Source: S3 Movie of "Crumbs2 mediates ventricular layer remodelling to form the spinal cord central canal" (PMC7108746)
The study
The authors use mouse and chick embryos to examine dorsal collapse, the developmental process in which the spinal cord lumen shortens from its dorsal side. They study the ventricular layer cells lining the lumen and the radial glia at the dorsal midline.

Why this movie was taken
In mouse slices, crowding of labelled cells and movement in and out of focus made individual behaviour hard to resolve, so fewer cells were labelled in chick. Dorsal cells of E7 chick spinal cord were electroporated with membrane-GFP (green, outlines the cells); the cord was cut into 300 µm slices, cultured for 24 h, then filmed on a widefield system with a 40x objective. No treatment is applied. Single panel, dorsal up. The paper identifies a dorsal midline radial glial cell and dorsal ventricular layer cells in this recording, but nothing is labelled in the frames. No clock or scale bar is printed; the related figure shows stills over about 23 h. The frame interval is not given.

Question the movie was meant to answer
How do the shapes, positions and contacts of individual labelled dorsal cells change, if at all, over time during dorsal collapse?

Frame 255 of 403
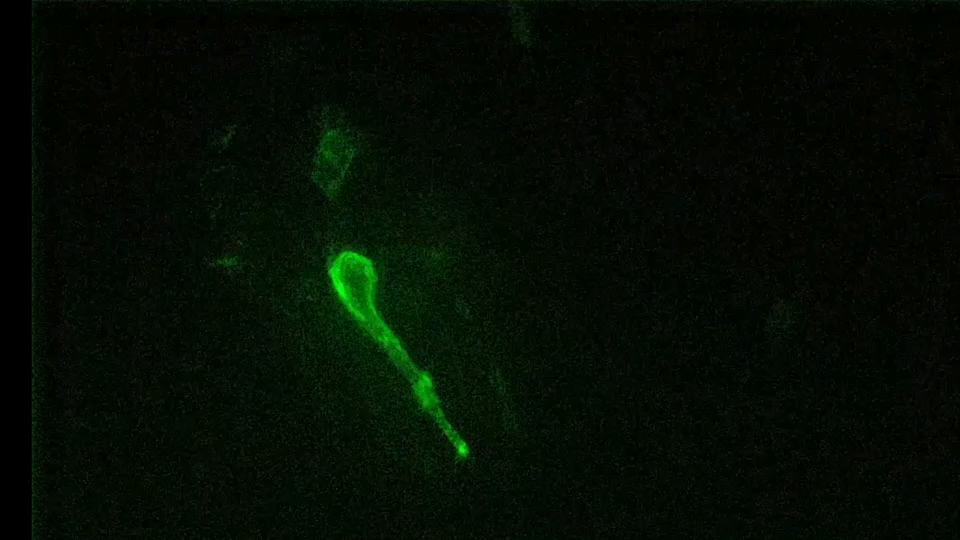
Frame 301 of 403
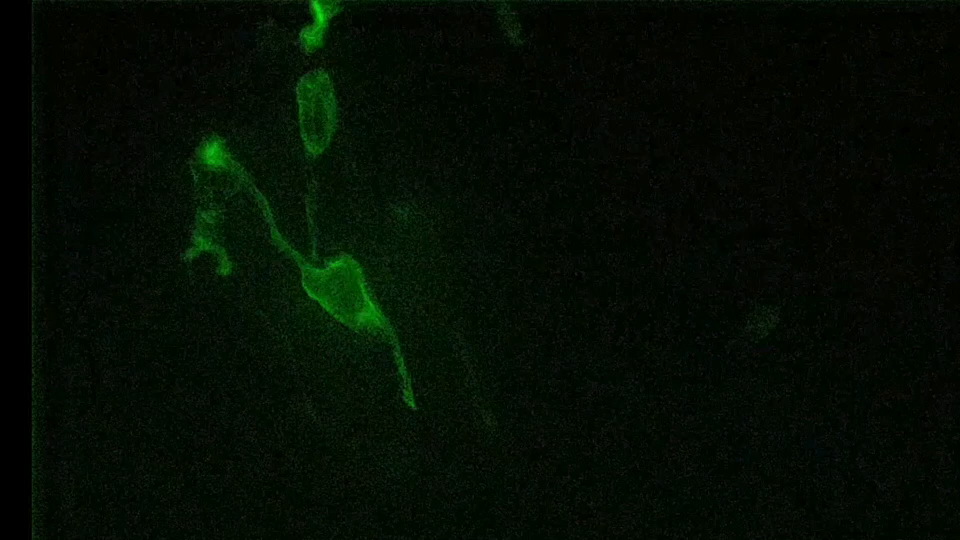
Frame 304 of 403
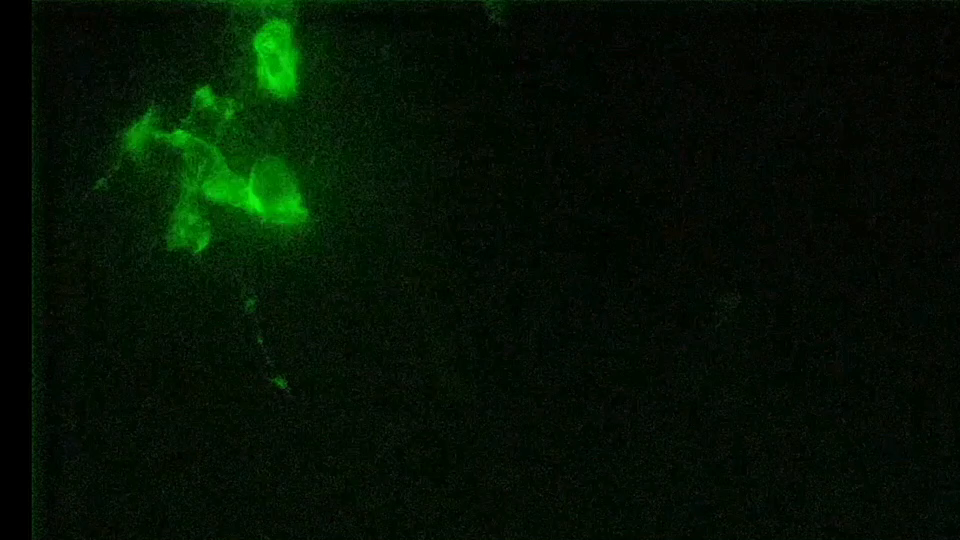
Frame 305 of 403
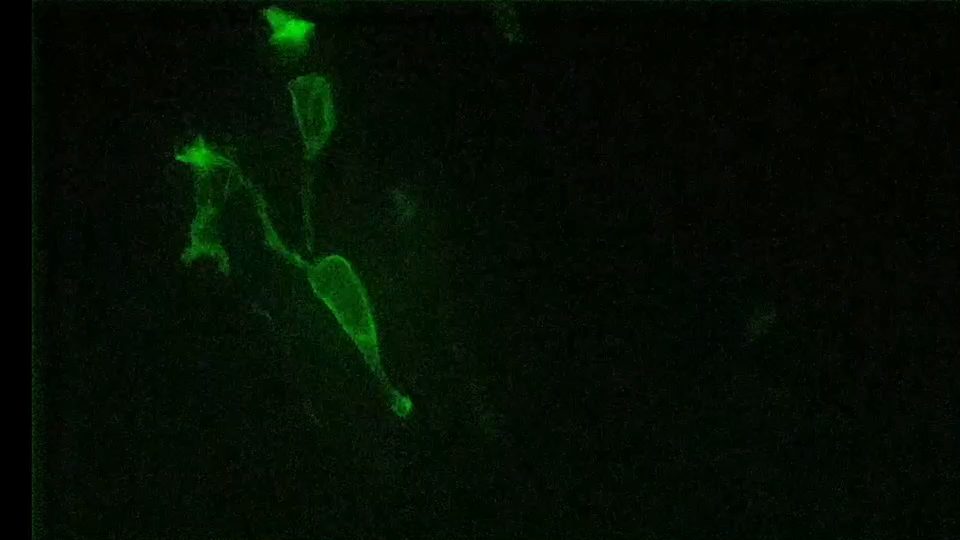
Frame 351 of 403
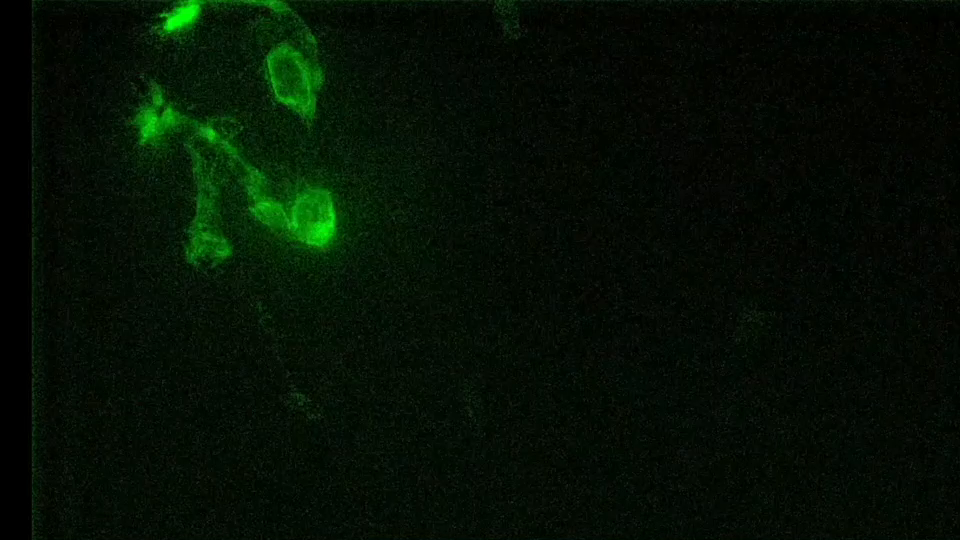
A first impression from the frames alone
A growth-cone-like process appears before the endfoot clearly retreats, then swings from ventral to dorsal. Seen: in frame 264 a bright tuft, joined to the soma by at most a faint thread, lies beside the ventral process while the endfoot tip is still in place. By 275 a spiky protrusion sits on that side of the soma. By 287-298 it is a shafted process with a bright fan reaching the outlying cell, while the endfoot is leaving its line. Inference: the cell may start building a new axis while still anchored, so repolarisation could precede or help cause release. In the usual picture, loss of apical contact comes first. The tuft may also have been the tip of another labelled cell before 275, for example the withdrawn slender process.

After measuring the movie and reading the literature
Cell reaches out before its foot lets go
In a chick spinal cord slice, one cell lining the central cavity grew a short-lived side process, replaced it with a second one aimed dorsally, and then visibly pulled in its foot; the paper already reports that reaching comes before leaving.

The brightest cell in this chick slice is a ventricular layer cell with its soma dorsal and its endfoot on the lumen. The question was whether it starts a new process before it lets go. The test that would settle this, a junction marker, was not in the movie, so only visible movement of the foot can be ordered, in one cell.

The movie has about 149 distinct images, roughly 10 minutes apart when matched to the paper's printed times. Image by image, the tuft seen at frame 264 begins at frame 258 as a bulge on the base of the bright soma, is a spiky tuft at 261, and is carried on a thin shaft from the soma's corner by 269. The join is clear at 258-261 and 269 and weaker between and at 271, so the slender neighbour, whose tip had just withdrawn past this place, remains a minor rival.

The process does not swing. At frame 274 the first, ventral-pointing process is a shrinking stub while a second spiky protrusion leaves the same side of the soma higher up. The stub disappears, and the second reaches the outlying cell by about 285-296.

The endfoot tip keeps its line until 261, shifts sideways over 263-271, and retreats clearly from 285; the single plane of the same slice agrees. The bulge thus precedes clear retreat by about 1.7 hours but the first shift by under an hour. Against full anchoring, endfoot brightness had dipped before, and the single-plane endfoot area was already falling before the tuft.

Cause is untested and not favoured. The same cell made at least four earlier protrusions without retreating for about three hours or more, and apical proteins are already missing from fixed mouse cells in the equivalent position. Neither of the two independent movies opened gave a readable test.

The main finding is in the source paper. Its text says delamination is preceded by a protrusion reaching towards the previous cell or the midline glial cell, in three chick cells with a similar reorientation in three mouse cells, and suggests this may enable delamination. Figure 3B marks this very tuft at 16 hours. Zebrafish spinal neurons likewise put out transient protrusions before apical detachment. What is left as new is one cell replacing a first process with a second, a small detail.

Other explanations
1. The tuft is the withdrawn tip of the slender (pink) cell. For: that tip retreats past the bright soma's base at f222-247, its tail later runs to the same soma corner, it was lost from view just before the tuft appeared, and the join is weak at f263-266 and f271. Against: the tuft starts as a bulge of the bright soma, the shaft is rooted there at f269, the second shaft stays with the bright cell when the pink tail withdraws at f310-323, and the authors colour the tuft as the blue cell. Probability 0.1.
2. Junction loosening comes first and the protrusion is an early sign of it. For: apical proteins are reduced in fixed mouse tissue; sideways tip shift only 20-50 min after the bulge; S5 endfoot area falling before the tuft; Fig 3C dates delamination at about 15.5 h, close to or before the bulge at about 15.7 h. Against: the endfoot tip stays visible near its line until about f280. Probability 0.5.
3. Ordinary continuous protrusive activity that coincides with release. For: at least 4 earlier episodes without release. Against: only the last becomes a long stable shaft. Probability 0.35, and compatible with 2.
4. Artefact of focus, drift or splice. Against: two processings agree; over f261-274 the debris spot moved about 2 px in x while the tip moved 18 px; the splice is at f304. For: the spot jumps by up to 10 px at f277-280 and y jitter is large, so small shifts are unsafe. Probability 0.03.

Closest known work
Nearest: PMC7108746 (source, opened): same cell, protrusion and order, and a similar functional suggestion; left as new is only the replacement of one process by another, in 1 cell. Nearest outside it: PMC6584357 (opened, passages): zebrafish spinal neurons put out two long basal protrusions while apically attached, retract them, then detach (19 of 24 cells); same order, but neurons, at the basal surface, with no dorsal reach onto glia. PMC1636330 (opened, passages): zebrafish retinal ganglion cells; delay between apical retraction and axon formation measured, and axons form without apical detachment in Slit1b morphants. PMC8995095 (opened, passages): chick sub-apical lateral protrusions are withdrawn before delamination; different position and direction of change. PMC10482005 (opened, passages): nuclear beta-catenin rises before junction dismantling in chick neurons; molecular parallel only. PMC6956438 (opened, passages): fixed mouse dorsal collapse, no reaching process in the passages read.

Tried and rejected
A 'swing' of one process: rejected, two coexist at f274. Tip tracking at a high threshold lost the thin tip after f288; a lower threshold still fails at f293 and f307. Endfoot brightness as a release clock: rejected, it dips at f250-252 and f266-269 as low as at f282. S5 endfoot area falls before the tuft, but fixed threshold, bleaching and focus prevent reading it as loosening. The debris spot as drift reference is cut by the frame edge in y and jumps in x at f277-280. The join test at f271 has a control of 52 against 64, so that image is weak. Protrusion as a trigger: at least 4 earlier episodes without release speak against it.

